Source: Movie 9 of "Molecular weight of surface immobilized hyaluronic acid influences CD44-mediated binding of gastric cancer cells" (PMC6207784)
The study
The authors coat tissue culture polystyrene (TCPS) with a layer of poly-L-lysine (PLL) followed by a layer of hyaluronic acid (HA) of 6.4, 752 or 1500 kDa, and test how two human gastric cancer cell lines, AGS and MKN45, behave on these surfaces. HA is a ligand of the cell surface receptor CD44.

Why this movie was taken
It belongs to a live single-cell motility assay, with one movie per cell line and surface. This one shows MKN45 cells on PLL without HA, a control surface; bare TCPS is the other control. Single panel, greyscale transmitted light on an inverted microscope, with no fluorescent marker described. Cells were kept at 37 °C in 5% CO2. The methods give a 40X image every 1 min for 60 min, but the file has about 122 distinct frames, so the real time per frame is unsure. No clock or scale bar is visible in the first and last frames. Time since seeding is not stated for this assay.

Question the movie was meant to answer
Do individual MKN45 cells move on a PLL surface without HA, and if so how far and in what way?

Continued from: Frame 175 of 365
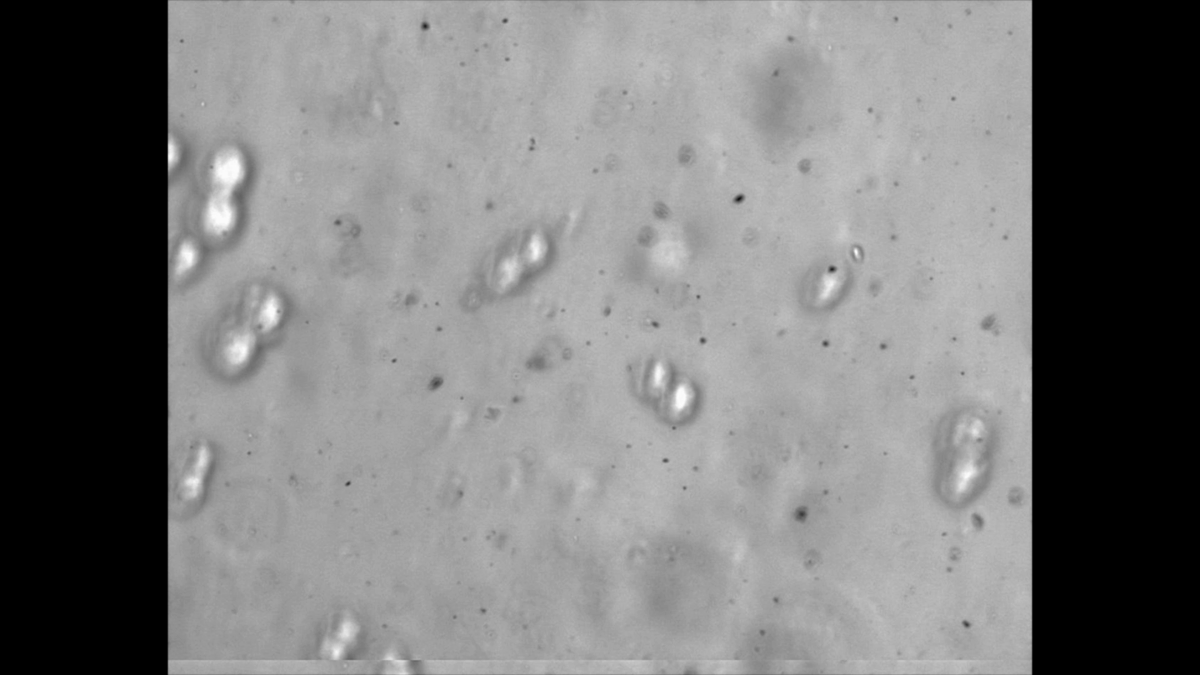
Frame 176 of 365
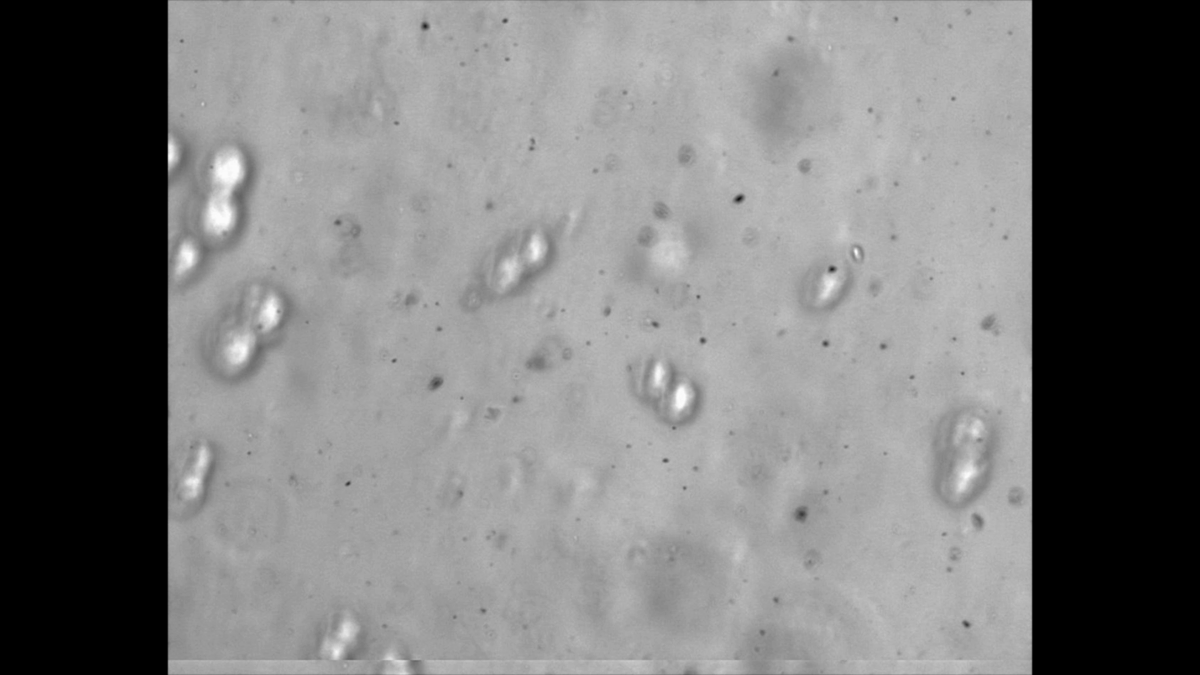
The MKN45 cells do not change over this step because it shows the same recorded image again: every pair keeps its angle and contact, the lone cell keeps its outline, and the newcomer beside the large left-hand pairs and the cell at the lower edge both stay where they were. The stillness therefore cannot show whether the recently arrived cells have gained a firmer hold on PLL, or whether whatever swung the mobile pair's lower partner has ended. Nor does it count against slow crawling.

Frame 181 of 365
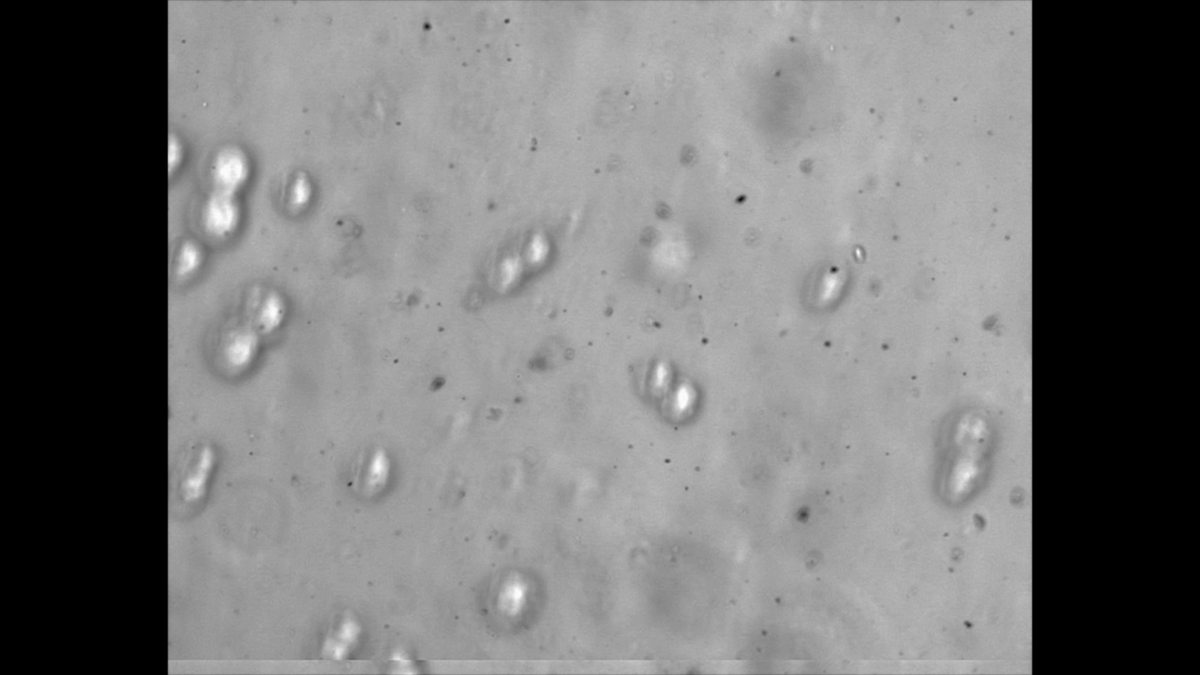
Three loose MKN45 cells appear together while the cells already held on the PLL stay put, so this is delivery of cells, not migration. One newcomer lies beside the upper large left-hand pair and two lie in open space further down. All were absent in the previous image, probably one minute earlier, and none touches a possible parent, which rules out division as their source. Several cell diameters in one minute is too fast for crawling. Either a pulse of flow carried them in or they settled from suspension above the focal plane; their paths were not captured, so I cannot choose between these.

The newcomers are rounded or slightly oval, with no clear lamellipodium or tail. Whether they have stuck or are only passing through cannot be told yet. The established pairs and the lone cell move only with the debris and do not pivot, so any push was too weak or too local to shift their attachments. The lower-edge cell shifts slightly more than the debris, so it is probably still loose.

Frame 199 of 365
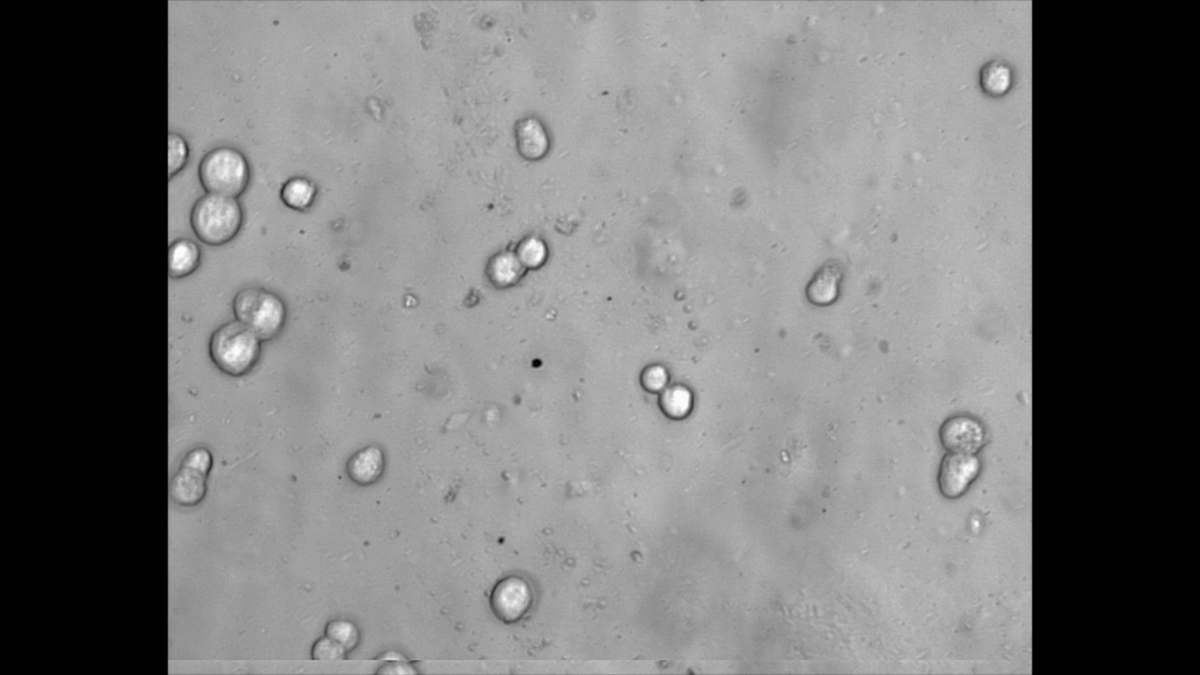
The three MKN45 cells delivered earlier have stayed, so loose cells can at least settle on PLL, but their hold is incomplete. The two in open space rock by up to about a quarter of a diameter, first together one way and then back, while the large left-hand pairs stay fixed. This reversible, shared timing fits fluid drag on small attachment sites better than stepwise crawling. A fourth cell appears near the central pair during the first shift, and a fifth enters near the far field edge late on. Both arrive too fast for crawling and away from any possible parent, so transport or settling is likelier.

A refocus at the end sharpens every outline, which should not be read as cell rounding or spreading. It nevertheless shows real differences from the sharp early images. The lower partner of the central pair, smooth then, is now granular and knobbly at its margin, and the lower partner of the mobile large pair is oval rather than round, so cortex and shape have changed in cells that stayed attached. The lone cell is pear-shaped, its narrow end meeting the fixed spot I took for debris; that end could be a tether held there or a stable bulge. No cell shows a clear lamellipodium.

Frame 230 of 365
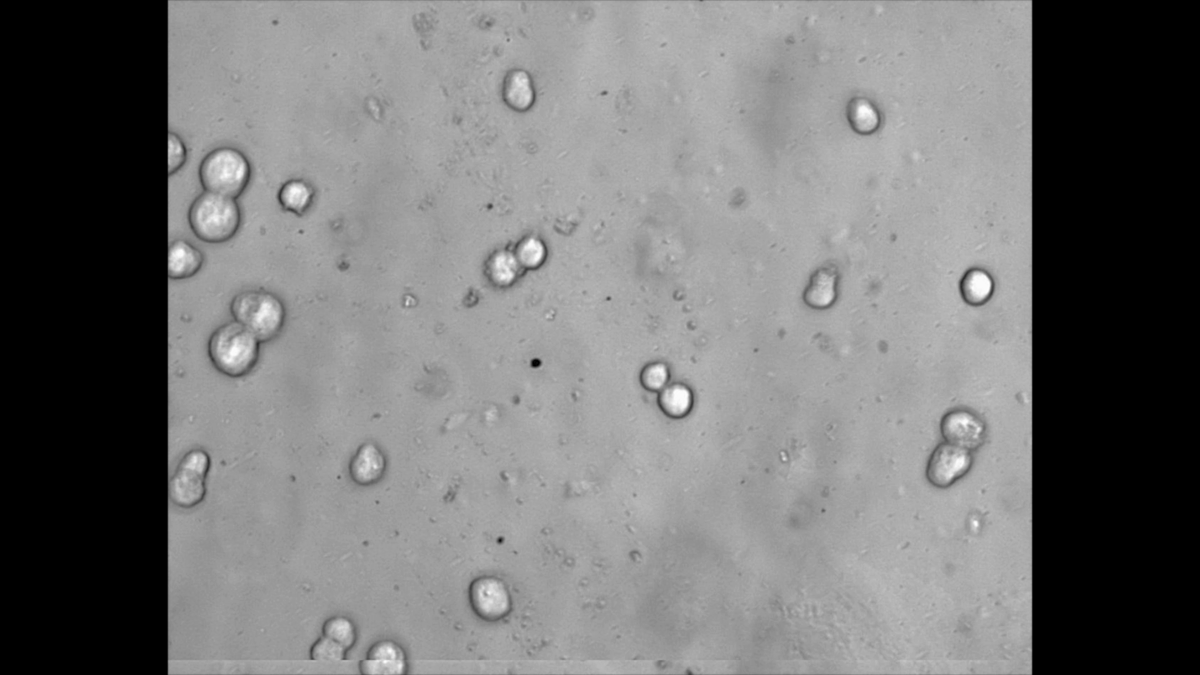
The MKN45 cells delivered earlier are still only weakly held on the PLL in some cases, and several now slip rather than rock. The one beyond the central pair first turns in place, then moves about one diameter toward the nearest field edge, mostly late. The larger open-space cell slides sideways a little under half a diameter, mainly in one early step, and does not return. The fifth arrival travels about three diameters diagonally in three minutes and leaves across the upper edge. The displacements share a sideways component, which fits fluid transport with unequal attachment. The smaller open-space cell barely moves, so it may have gained a hold.

Two more cells appear between images, a bright round one and then another nearer the upper corner, both well away from any possible parent.

Attached cells also change shape without travelling. The newcomer beside the large left-hand pairs pushes out a blunt lobe (or rolls it into view), and the small cell beside the upper pair gains a pointed lower margin, possibly a protrusion or a tether under tension. The lone cell keeps its place and its neck. With no lamellipodium or sustained advance, none of this is evidence of crawling.

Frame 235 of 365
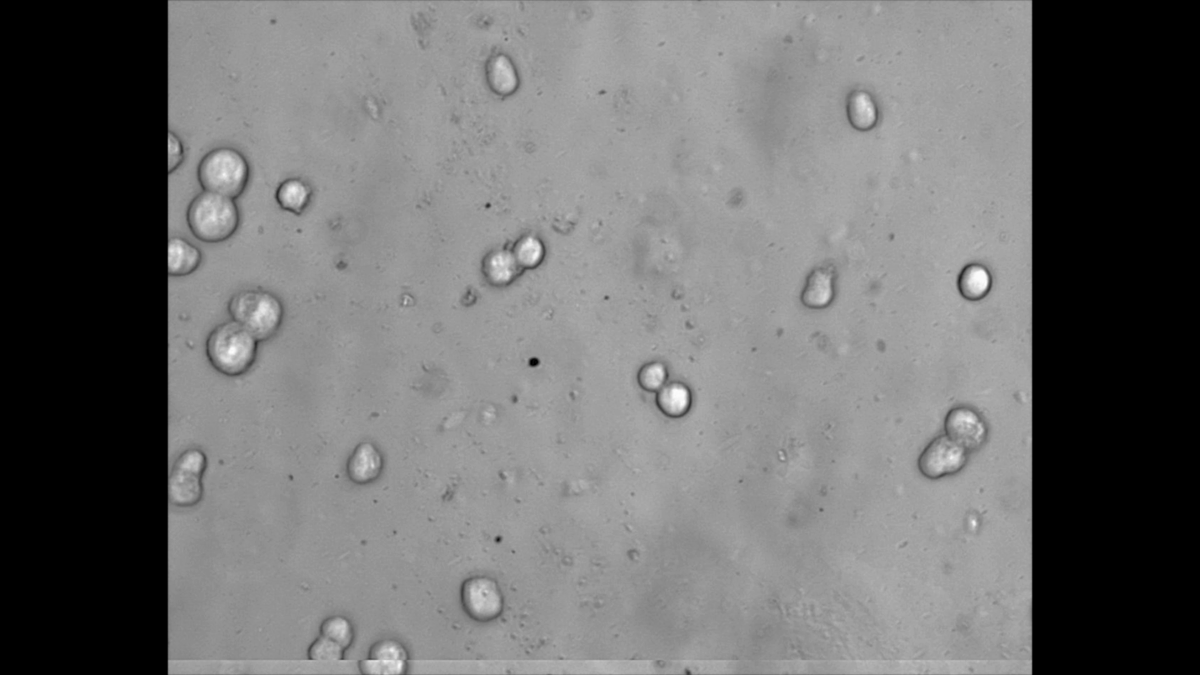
The loose MKN45 cells slip and pivot again while the well-held ones stay fixed, so attachment to PLL still differs from cell to cell. After allowing for slight debris drift, the single cell nearest the upper field edge slides a little over half a diameter diagonally toward that edge and tilts. The large open-space cell slips a further quarter of a diameter sideways. In the mobile large pair, the lower partner swings inward and upward as the upper one shifts slightly the opposite way, so the pair turns about an intact contact.

Several unconnected loose cells share an upward or leftward component in this single step, probably one minute, which fits uneven fluid drag better than crawling, although cell-generated tension at the pair's contact could contribute. The oval outlines of the loose single cells could reflect tilting, and none shows a clear lamellipodium or trailing tail.

The recently arrived bright, round cell barely moves and may have gained some hold. The lone cell keeps its neck and position, so that shape produces no visible advance.

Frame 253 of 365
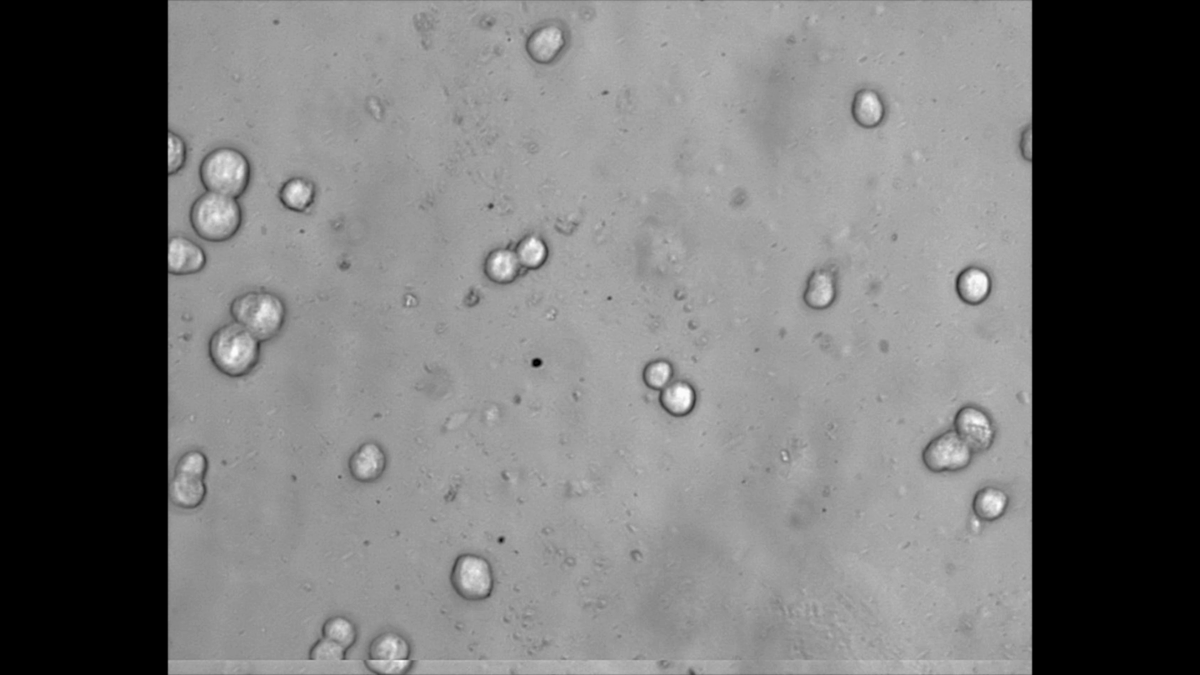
The loosest MKN45 cells keep slipping over the PLL, now in several consecutive steps. The single cell nearest the upper field edge covers about one and a half diameters diagonally across and upward. The large open-space cell slides a little over half a diameter, mostly upward. A new cell enters at the side edge below the mobile pair and moves inward and upward in shortening steps. Another appears partly at the same edge late on.

Visible changes come only about every six frames, which would match the stated one-minute interval, so the travel probably took about three minutes. At a typical carcinoma-cell size, the upper cell's speed would be several micrometres per minute. The shared upward component and absence of a clear lamellipodium or tail favour drag or rolling, although amoeboid movement is not excluded.

The established pairs and lone cell hold apart from a slight turn of the mobile pair. The small cell's pointed margin rounds off, so it was probably transient, though focus also changes.

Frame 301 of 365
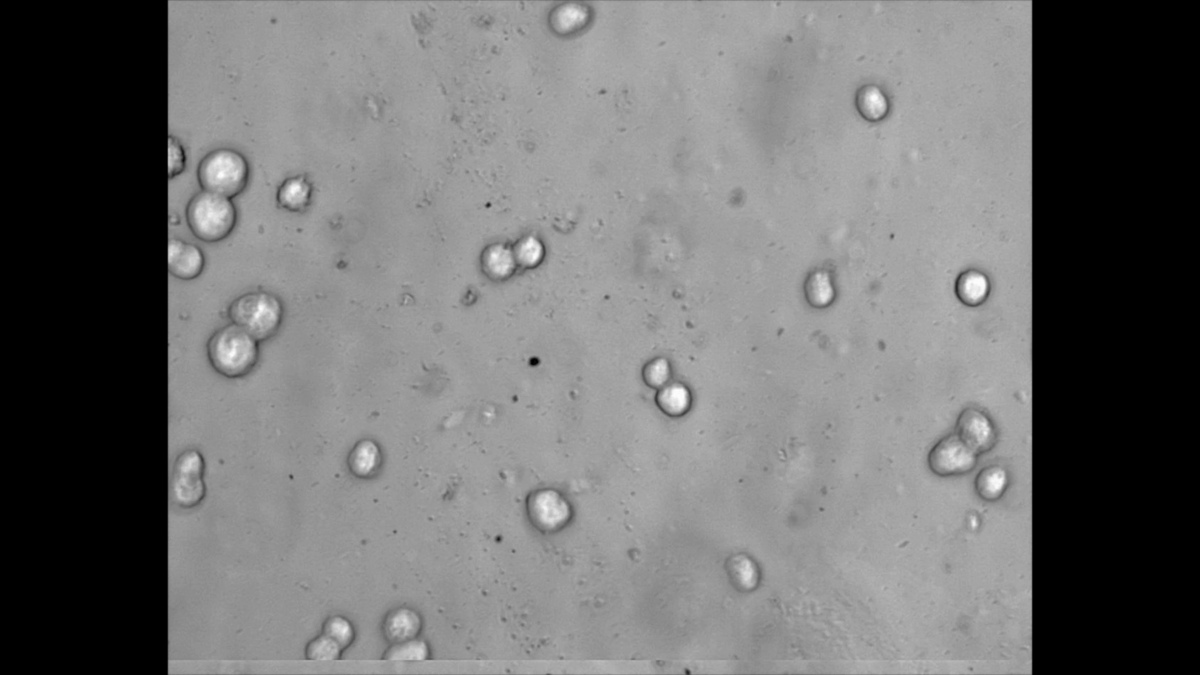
The loosest MKN45 cells now travel over the PLL in bursts and pauses while the large left-hand pairs and lone cell hold. The large open-space cell creeps upward, jumps nearly one diameter to the side and upward, rests with its margin over a fixed debris speck, then moves on. The cell nearest the upper edge jumps the same way in the same step, so a shared fluid push is likelier than crawling. The cell below the mobile pair moves up close beside it, then partly retreats without sticking, and an edge cell passes out at the upper corner.

One newcomer shows how cells arrive: it is first a blurred disc out of the focal plane, then a sharp round cell close by one minute later, so it most likely settled from suspension. The lower-edge cell proves to be part of a touching pair coming into view; I had taken it for a single cell.

Several attached cells deform in place. The mobile pair's lower partner forms a shallow cleft that later disappears without division, the cell at the edge beside the upper left-hand pair turns rough and spiky, the neighbouring newcomer draws in its lobe, and the small cell beside the pair becomes knobbly. Blebbing or failing health could explain the rough margins. No clear lamellipodium appears.

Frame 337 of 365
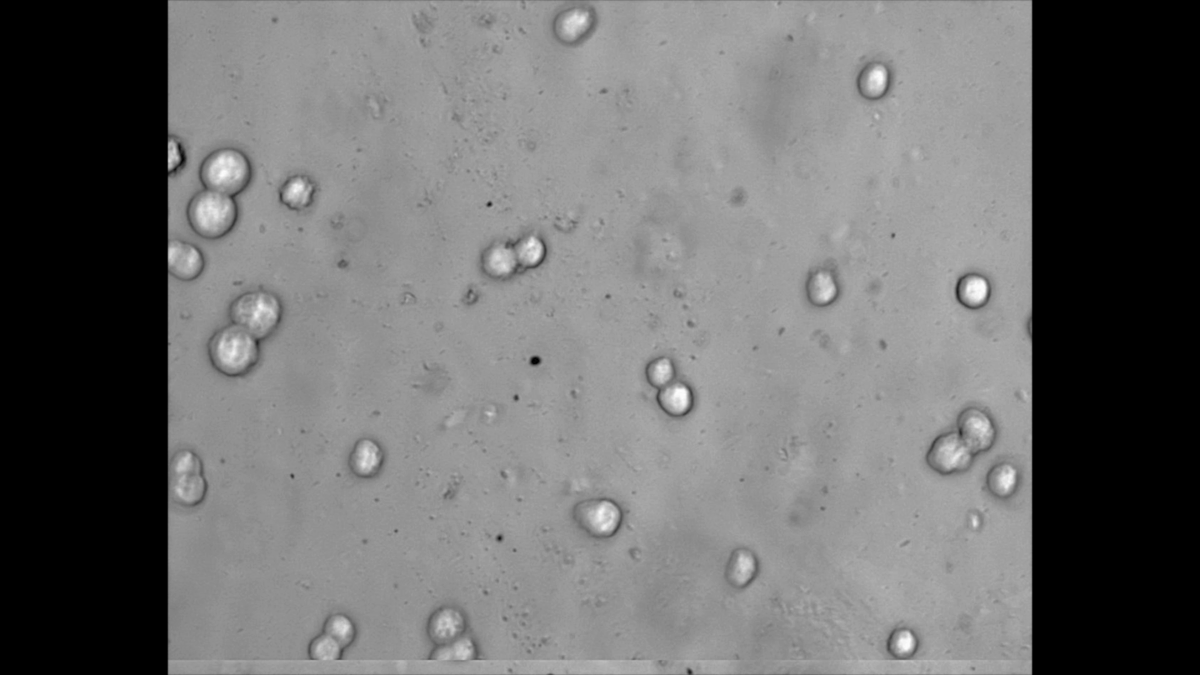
The large open-space MKN45 cell now gives this movie's best hint of active motility, although drag can still explain it. It slides about one diameter sideways: nearly half comes in one early one-minute step, and the rest as a slow creep of roughly a tenth of a diameter per minute. During the early step its round body becomes pear-shaped, and as it creeps it keeps a broad front and a dimmer taper behind. That rear could be contracting actomyosin or adhesion stretched under load, either of which would mean some grip on the PLL. No lamellipodium is visible, so polarized crawling is unproven.

The touching pair at the lower edge travels a similar distance in the same direction, also gradually, while the pair beside it barely moves. This favours a shared fluid push acting on unequal attachments. The single cell nearest the upper corner moves upward a little over half a diameter in the first two to three minutes, then stops, while the one at the upper edge stays, so flow must be uneven or motion partly cell-driven.

A round cell arrives abruptly at the lower edge, probably by transport or settling. The large left-hand pairs and lone cell hold.

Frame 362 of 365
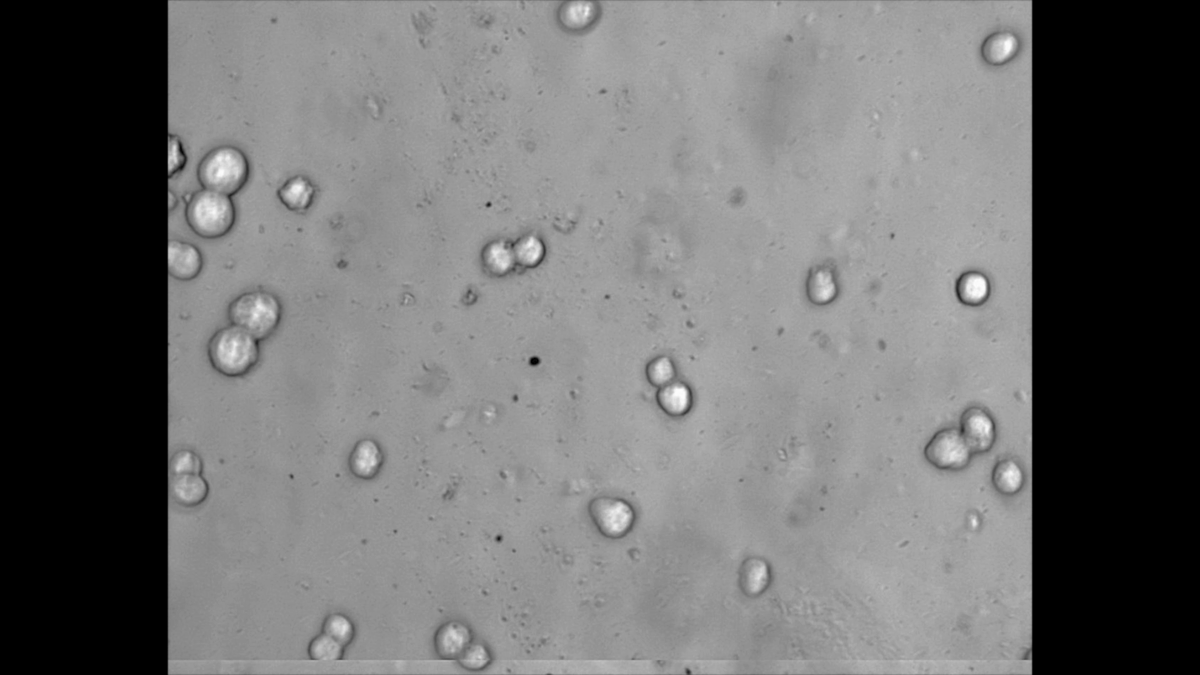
The loosest MKN45 cells are now swept sideways in shared bursts, which weakens my earlier hint that the pear-shaped cell was crawling. The single cell nearest the upper corner rests for a minute, then covers about three and a half diameters in three minutes, fast, slower, then fast again. The round cell at the lower edge moves the same way by roughly a diameter per minute, starting a minute sooner, and leaves the field as the other makes its last long jump.

In those final steps the pear-shaped cell, nearly still since the last note, shifts about a third of a diameter in that direction. Its rear moves slightly more than its front and the taper shortens, with no visible lamellipodium. A tether stretched and then slipping under drag probably explains this, though rear contraction is not excluded. The nearby oval cell slides similarly, and the touching lower-edge pair swings round its contact.

The large left-hand pairs and lone cell hold. The small cell beside them stays angular without advancing. On this PLL, most visible displacement is therefore probably passive, limited by each cell's attachment.

